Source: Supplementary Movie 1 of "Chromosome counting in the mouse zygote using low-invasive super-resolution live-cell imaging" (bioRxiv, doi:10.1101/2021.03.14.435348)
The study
The authors set up a spinning-disk super-resolution microscope (SoRa) for living mouse embryos, look for imaging settings that limit light damage, and test whether chromosomes can be counted without removing cells.

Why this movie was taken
It is the basic time-lapse of the first mitosis with this system. The embryo is an ICR mouse egg fertilized in vitro, injected with mRNA for histone H2B-mCherry, frozen, and later cultured on the microscope stage; imaging starts at the pronuclear stage. Left: bright field (BF). Right: H2B-mCherry, which marks chromatin (white on black). Excitation 561 nm, 0.1 mW, one time point every 10 min. Z-stacks were 101 planes, 0.5 µm apart; whether the right panel is one plane or a projection is not stated. The printed clock (hours:minutes) runs from 00:00 to 16:50 over 102 frames. Scale bar 10 µm.

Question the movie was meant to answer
How do the embryo and its chromatin look and change over the period of the first mitosis, and how much chromosome detail can be seen?

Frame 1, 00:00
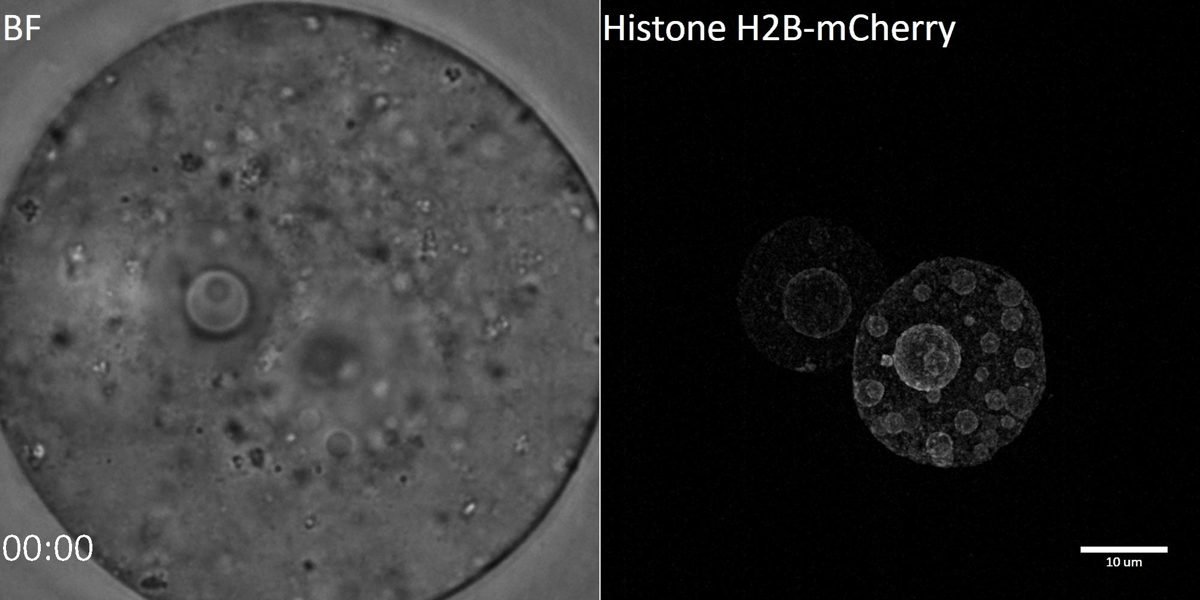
This is a one-cell mouse embryo whose two parental genomes still sit in separate pronuclei. In mouse zygotes generally, each pronucleus replicates its DNA as the pair moves to the cell centre. The chromosomes then condense, the envelopes break down, and a spindle assembled without centrioles segregates both sets; the two genomes first share a nucleus at the two-cell stage. H2B-mCherry, translated from injected mRNA, loads into nucleosomes and reports chromatin. The experiment asks whether individual chromosomes can be followed through this division without light damage stopping it.

The zygote is now in interphase: both pronuclei are rounded, with fine, dispersed chromatin and no condensed threads. They lie side by side. Bright field resolves the large nucleolus precursor body of the smaller pronucleus and, less sharply, a small peripheral body in the larger one, whose main body is blurred; the two pronuclei therefore overlap in depth but are probably centred at different levels. These bodies are dense, transcriptionally quiet protein spheres, and chromatin coats them as shells. The larger pronucleus, roughly 22–25 µm across, holds one about 8 µm wide plus many small ones; the smaller is dominated by a single large body. The larger is probably paternal, as is usual in mice, but no parental marker confirms it. The smaller one's weaker signal could reflect less H2B-mCherry loading or imaging depth. S and G2 phase cannot be distinguished here.

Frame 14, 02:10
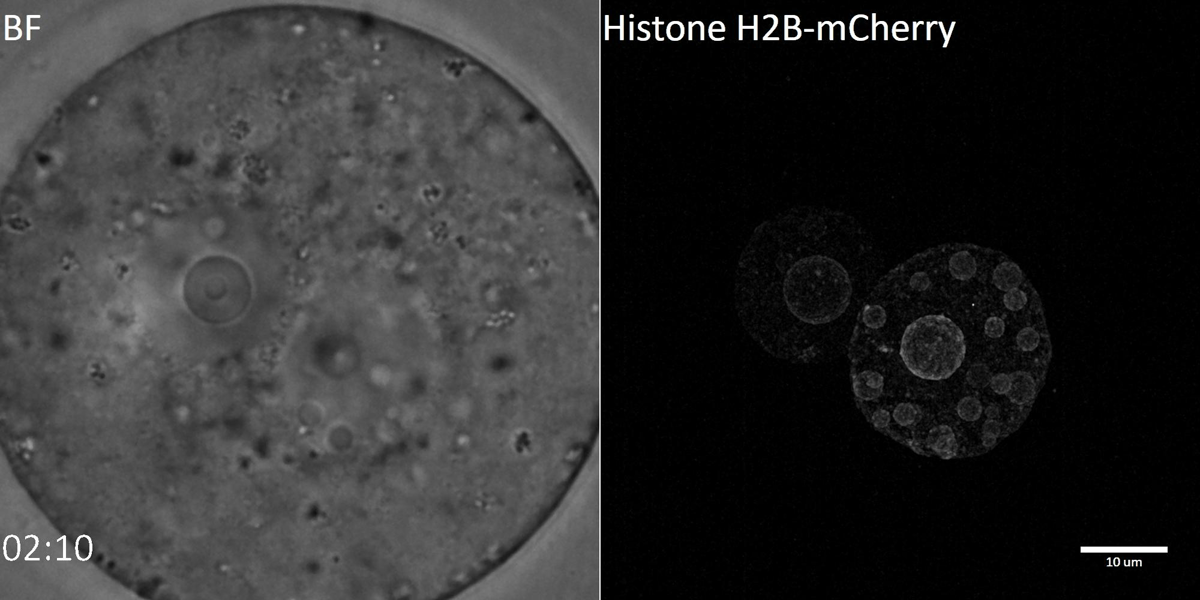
The zygote stays in interphase, but the larger pronucleus is reorganizing its interior. Its envelope expands modestly, by about 0.5–1 µm in diameter and mostly within the first hour, presumably through continued nuclear import. Several small nucleolus precursor bodies around the large one disappear; the small ring overlapping it is gone by 01:00. These droplet-like bodies may have fused with it, as small bodies usually do in mouse pronuclei (PMC6101414). The large body does not widen, however: its shell narrows by about 0.2 µm, where absorbing a 2–3 µm sphere should add about 1% to its diameter. Dissolution or movement in depth explains the losses equally well.

The compact chromatin clump beside the large body also fades, while the shell around that body remains. No condensed threads appear, so mitotic entry is not yet visible. H2B-mCherry dims by about a quarter in the larger pronucleus but only by about a tenth in the smaller, mostly before 01:30, and then levels off. Bleaching alone should dim both alike and continue, so depth, or new reporter offsetting the bleaching, probably contributes.

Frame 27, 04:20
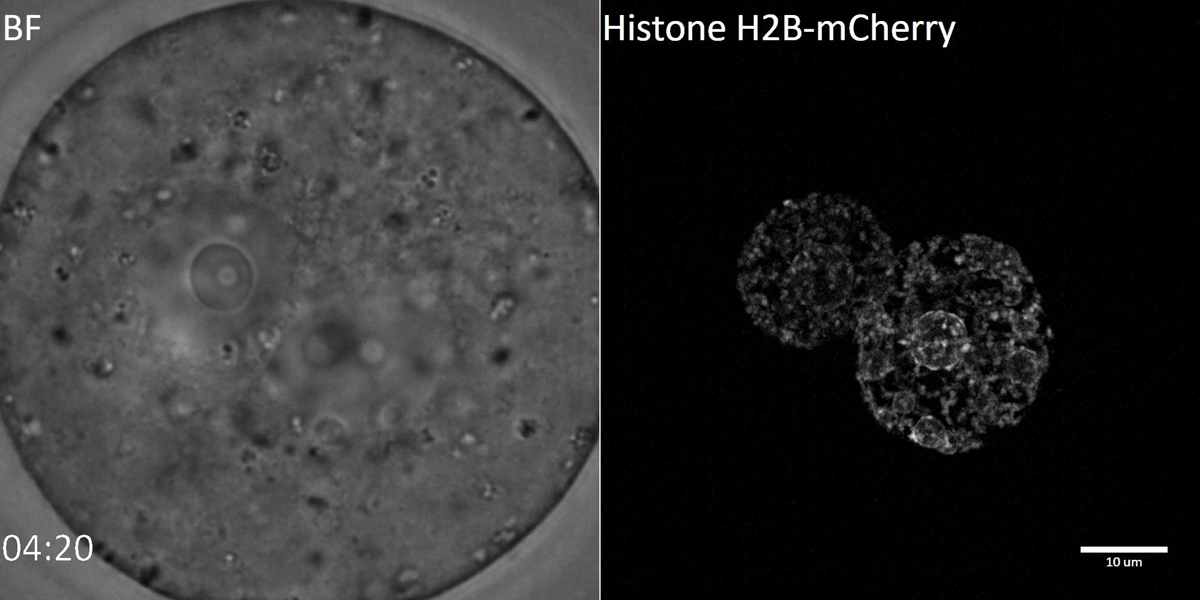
Both pronuclei have entered prophase, and the smaller one starts first. Chromatin stays fine until about 03:20, when a few compact specks appear, mainly at the edge of the smaller pronucleus. Its chromatin is granular by 03:50–04:00, while that of the larger coarsens only from about 04:10; by 04:20 both hold short, thick clumps separated by chromatin-poor gaps. Rising CDK1–cyclin B activity in the shared cytoplasm, acting through condensins, probably drives this, which would mean replication is largely finished; the 10–20 minute offset then points to a difference between the nuclei, such as import or chromatin state. H2B-mCherry brightens as chromatin compacts, earlier and more strongly in the smaller pronucleus (about 2.5-fold, against 1.7-fold), so its earlier dimming did not mean lost DNA.

Chromatin is also reorganizing on the nucleolus precursor bodies. The larger pronucleus's main shell contracts by roughly 0.5 µm and becomes patchy, while most small shells are no longer recognizable. In the smaller pronucleus the shell breaks up, yet bright field still shows its body, so chromatin rearranges before that body dissolves. Both pronuclei keep rounded, separate territories, suggesting largely intact envelopes, although no envelope marker confirms this. Individual chromosomes cannot yet be counted.

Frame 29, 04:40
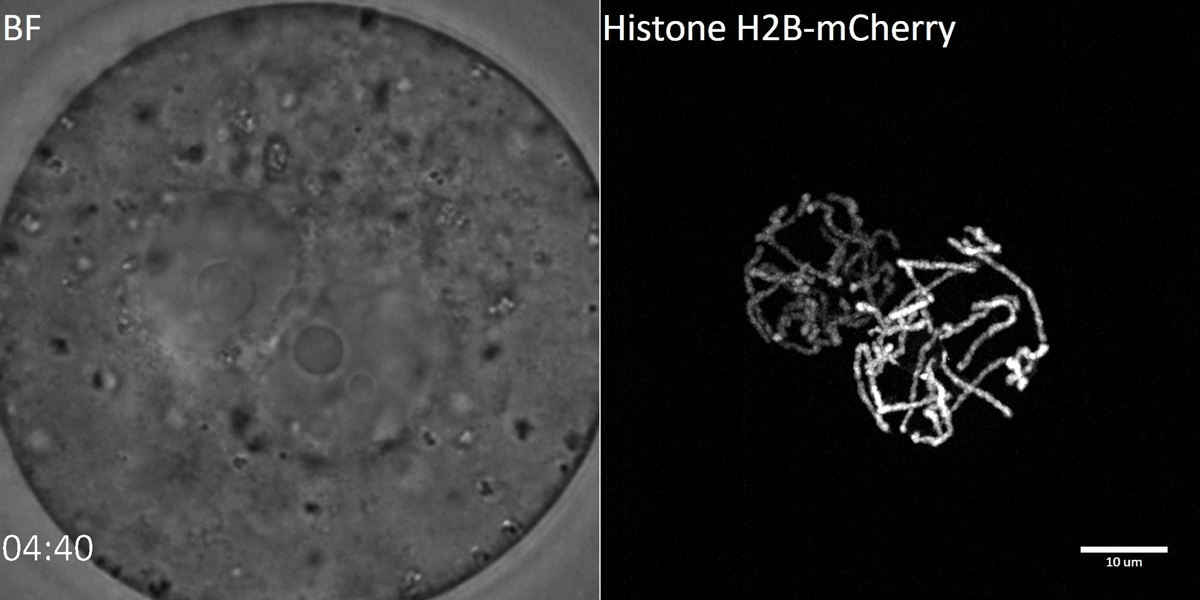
The zygote's chromosomes have passed from granular chromatin to discrete mitotic threads in 20 minutes. The larger pronucleus, slower to turn granular, now overtakes the smaller: its chromatin forms a thread network by 04:30, when the smaller is still granular, a lag of about 10 minutes. By 04:40 both contain smooth rods roughly 1 µm thick, some spanning 10 µm or more. Nuclear condensin II and topoisomerase II probably fold and disentangle the threads. Because the lead changes hands, a simple delay of one pronucleus does not explain the difference; nuclear import or chromatin state could set how fast each step runs.

Chromatin also leaves the nucleolus precursor bodies. The larger pronucleus's main shell still carries attached threads at 04:30 but is gone by 04:40, while bright field shows a body about 5–6 µm wide in a chromatin-poor gap. The smaller pronucleus's body has faded, suggesting disassembly or defocus.

Granule-free zones still outline both pronuclei and many chromosomes follow their edges, so the envelopes are probably intact or only just opening. Many individual chromosomes are traceable, but crossings prevent a full count.

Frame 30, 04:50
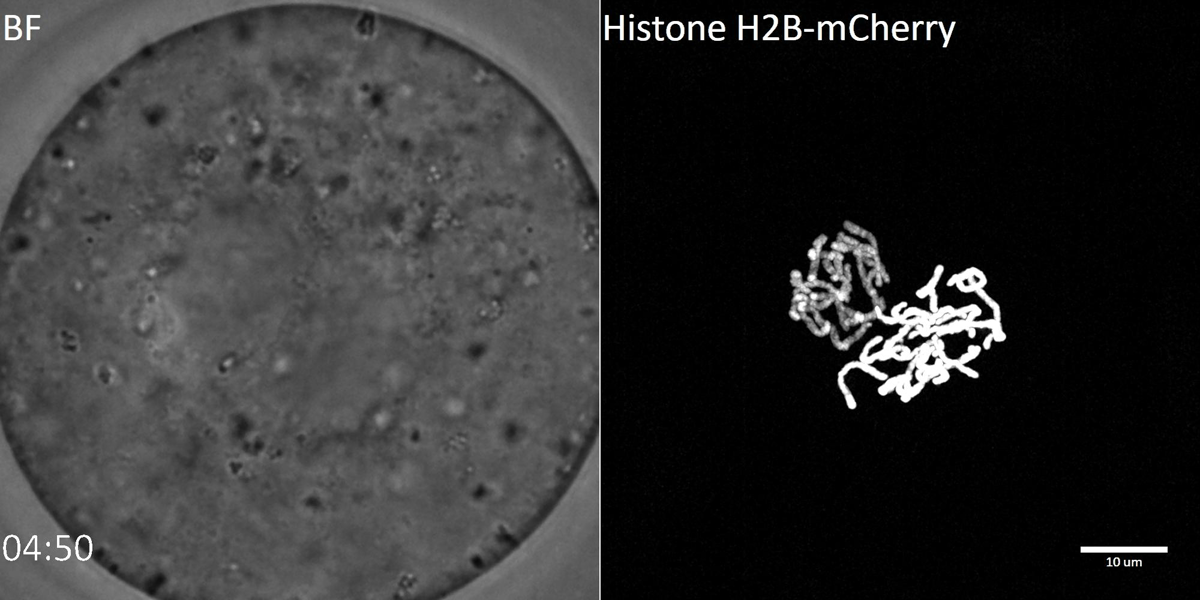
Both pronuclear envelopes have probably broken down, taking the zygote into prometaphase. Bright field loses both rounded outlines and the remaining nucleolus precursor body, leaving a diffuse granule-poor zone; defocus alone would not explain the simultaneous change in the chromosomes. CDK1 typically drives this step by disassembling lamins and nuclear pores.

Each chromosome set now gathers inward: the larger shrinks from about 22–25 µm across to 17–19 µm, the smaller from about 17–18 µm to 11–14 µm. One hooked chromosome lies beyond the larger pronucleus's former edge, although cytoplasmic movement may contribute. Microtubules, unlabelled here, probably do the gathering. The parental sets touch but stay separate, consistent with the two parental spindles known from other mouse zygotes.

Chromosomes thicken and brighten as compaction continues, though saturation exaggerates width in the larger set. Bright spots in the smaller set, some at chromosome ends, may be pericentromeric heterochromatin or overlaps. Crowding makes counting harder than at 04:40.

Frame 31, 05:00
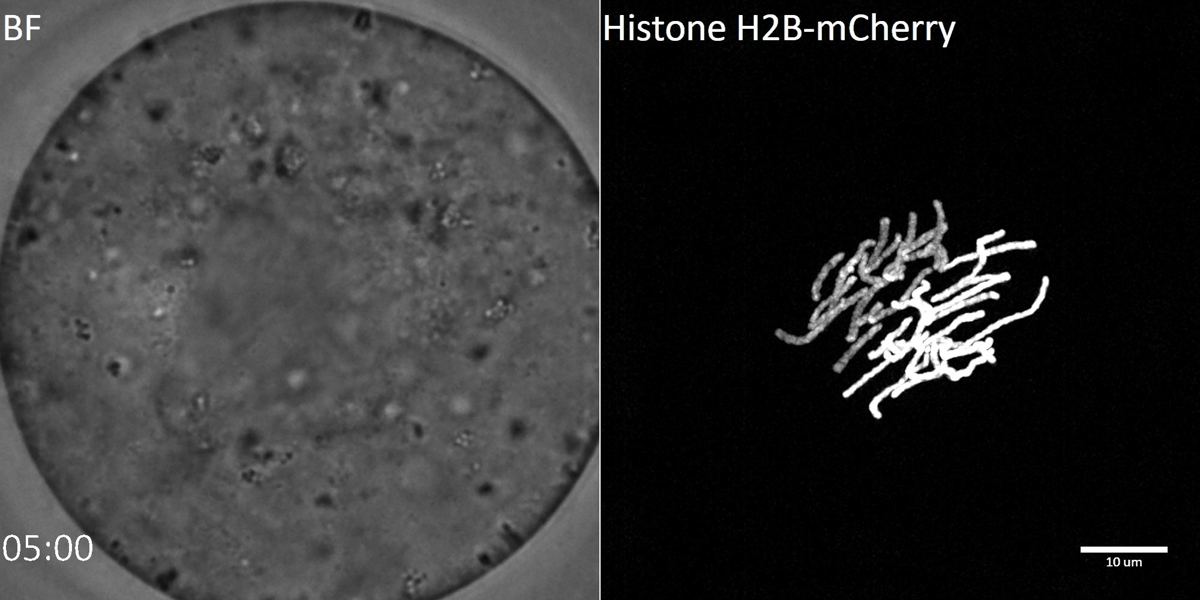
The zygote is advancing through prometaphase, and its chromosomes are probably coming under spindle force. Many curled chromosomes have straightened within 10 minutes, lying roughly parallel along one diagonal axis shared by both parental sets. Microtubules have probably bundled along that axis, with kinetochore motors and chromokinesins drawing the arms out. Mouse chromosomes have their centromere near one end, so pulling there would leave the arm trailing. The granule-poor zone persists in bright field, as expected if a spindle excludes organelles, but no tubulin label confirms it.

The inward gathering at 04:50 was therefore transient: the combined sets now spread from about 25 to 31 µm, with the smaller opening most. Alignment is incomplete, with steeper arms at the smaller set's outer edge and a tangle in the larger. The sets now lie side by side with little mixing, consistent with parallel parental spindles.

Most bright spots in the smaller set have gone, favouring overlaps over heterochromatin. More chromosomes can be traced, but the tangle still blocks a full count.

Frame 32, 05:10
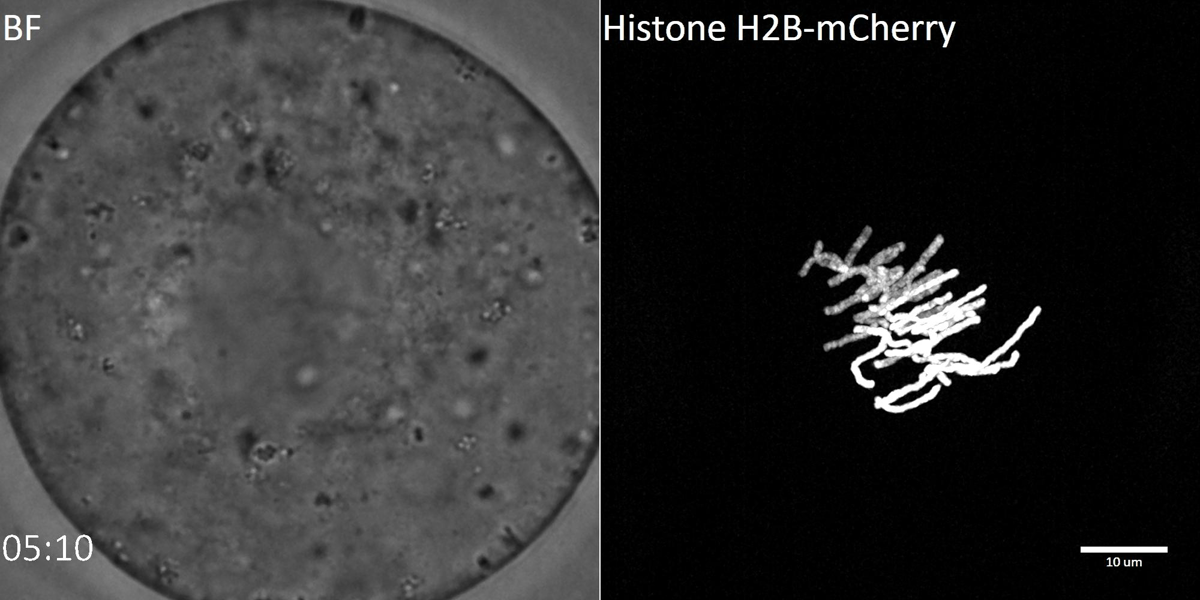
The zygote's chromosomes are congressing toward a shared equator. The combined sets shrink along their common arm axis from about 31 to 24 µm, yet keep a width of roughly 20–22 µm across it, so they are being drawn in along one direction instead of collapsing inward as at 04:50. Opposing kinetochore pulls and chromokinesin pushing on the arms probably do this, although some tilt of the spindle in depth could shorten that axis too.

Most arms in the middle now run parallel, but the larger set's outer edge lags: several chromosomes there stay hooked, and one long arm points far outward, perhaps not yet bi-oriented. The previous tangle has loosened into these curves.

The parental sets now overlap at their border, with weaker arms lying among brighter ones. This fits two parallel spindles coming together, though chromosomes at different depths could merely superimpose. The organelle-free zone is clearer, supporting a growing spindle. Overlap again prevents a full count.

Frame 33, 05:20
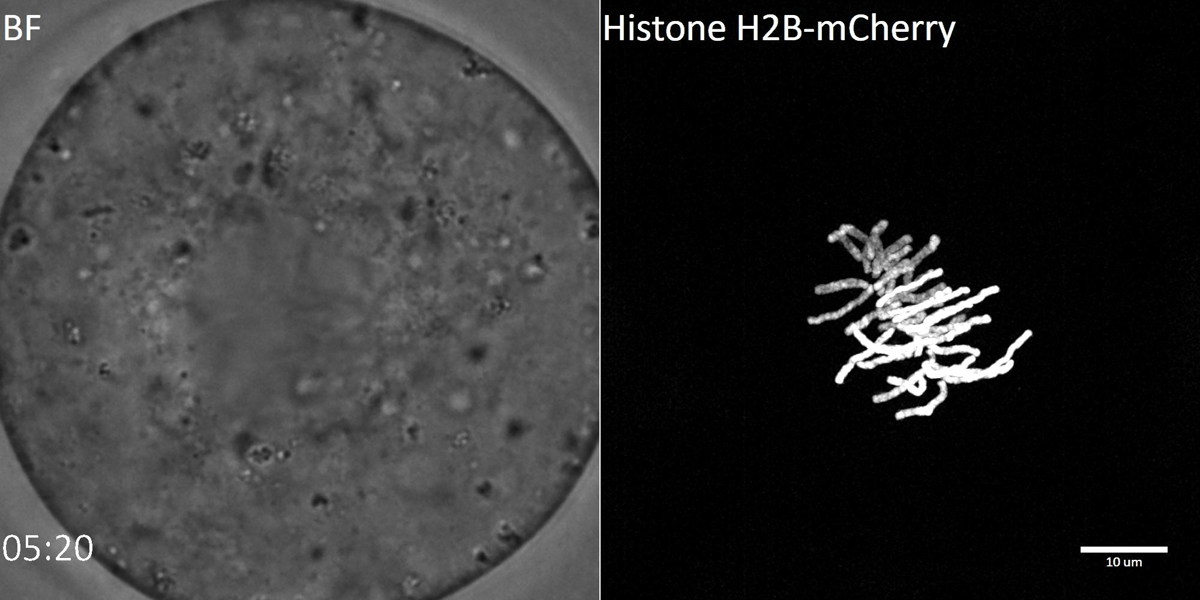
The zygote is still in prometaphase, with its chromosomes arranging about a midline but not yet forming a tight metaphase plate. Arms now project to both sides of a crowded central band, and two of the smaller set's chromosomes meet there by their inner ends. This is the layout expected if kinetochores gather at the equator and chromokinesins push the arms poleward, though centromeres are unlabelled.

The larger set's lagging edge is being reoriented: its big hook and outer loop have opened into straighter arms, leaving one small tight loop or crossing. The long outlying arm persists but its tip has come in by about 3 µm. Kinetochores there are probably still exchanging attachments. The smaller set's outer arms still fan out steeply.

Overall spread barely changes, roughly 23 µm along and across the arms, so the fast shortening has slowed and reorientation now dominates. Dimmer arms still lie among brighter ones at the border, but brightness may also reflect depth, so true mixing remains unproven.

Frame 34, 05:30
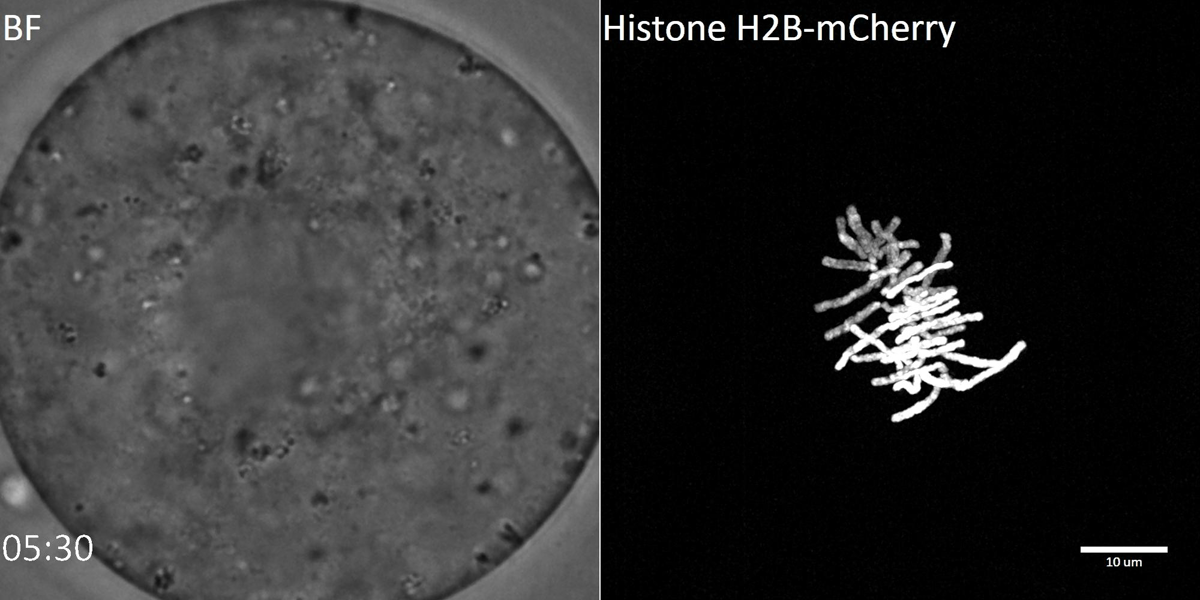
The zygote is still in prometaphase, but the larger set's central chromosomes are packing into a narrower band. Their outward tips on the long outlier's side draw in by roughly 2–4 µm, while those on the opposite side barely move. Kinetochore movement to the equator probably drives this, though further condensation could also shorten the arms.

The smaller set's outer chromosomes now splay like a rosette from clustered inner ends, and this edge extends almost 2 µm outward. Such fanning is expected at a plate's rim, where arms lie outside the spindle, so steep arms there need not mean poor alignment.

The larger set's outer edge is still rearranging. The tight loop has opened into a wavy hook, and the outlying arm resolves into two chromosomes that diverge toward the plate yet still touch or cross farther out. Their tips move in by less than 1 µm, but mouse centromeres lie near the inner ends, so a long arm pointing outward says little about whether its kinetochores are aligned. The dense band still hides centromere ends, preventing a full count.

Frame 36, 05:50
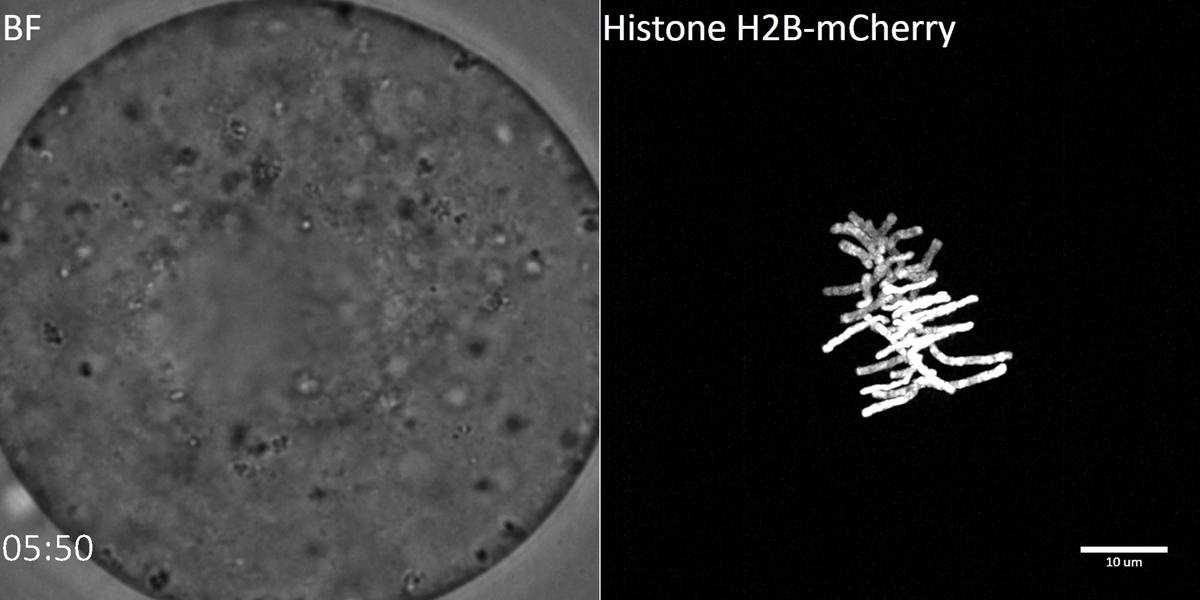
The zygote is close to metaphase: its chromosomes now form one narrow, continuous midline spanning both parental sets, with arms projecting to either side like ribs from a spine. This fits kinetochores gathering at a shared equator, since mouse centromeres lie near one chromosome end; in another embryo of the same study, a minor-satellite centromere probe lies along just such a midline. The smaller set still fans out at one end and the brighter set fills the other, so the parental genomes share an alignment but remain largely unmixed.

The larger set's outer edge becomes more orderly. The two chromosomes of the long outlier still touch near their tips at 05:40, but by 05:50 they have parted into separate arms. Topoisomerase II may have removed an entanglement, or a simple crossing may have slid open. Their tips move in by only 1–2 µm, probably because the arms are long, not because their centromeres are unaligned. The wavy hook has straightened alongside its neighbours, probably as attachments were corrected, although one chromosome still lies obliquely there. Individual arms are clearer, but the crowded midline still prevents a reliable count in this view; a companion movie, matching this embryo at about 05:30–05:40, rotates the z-stack and separates the chromosomes by three-dimensional segmentation.

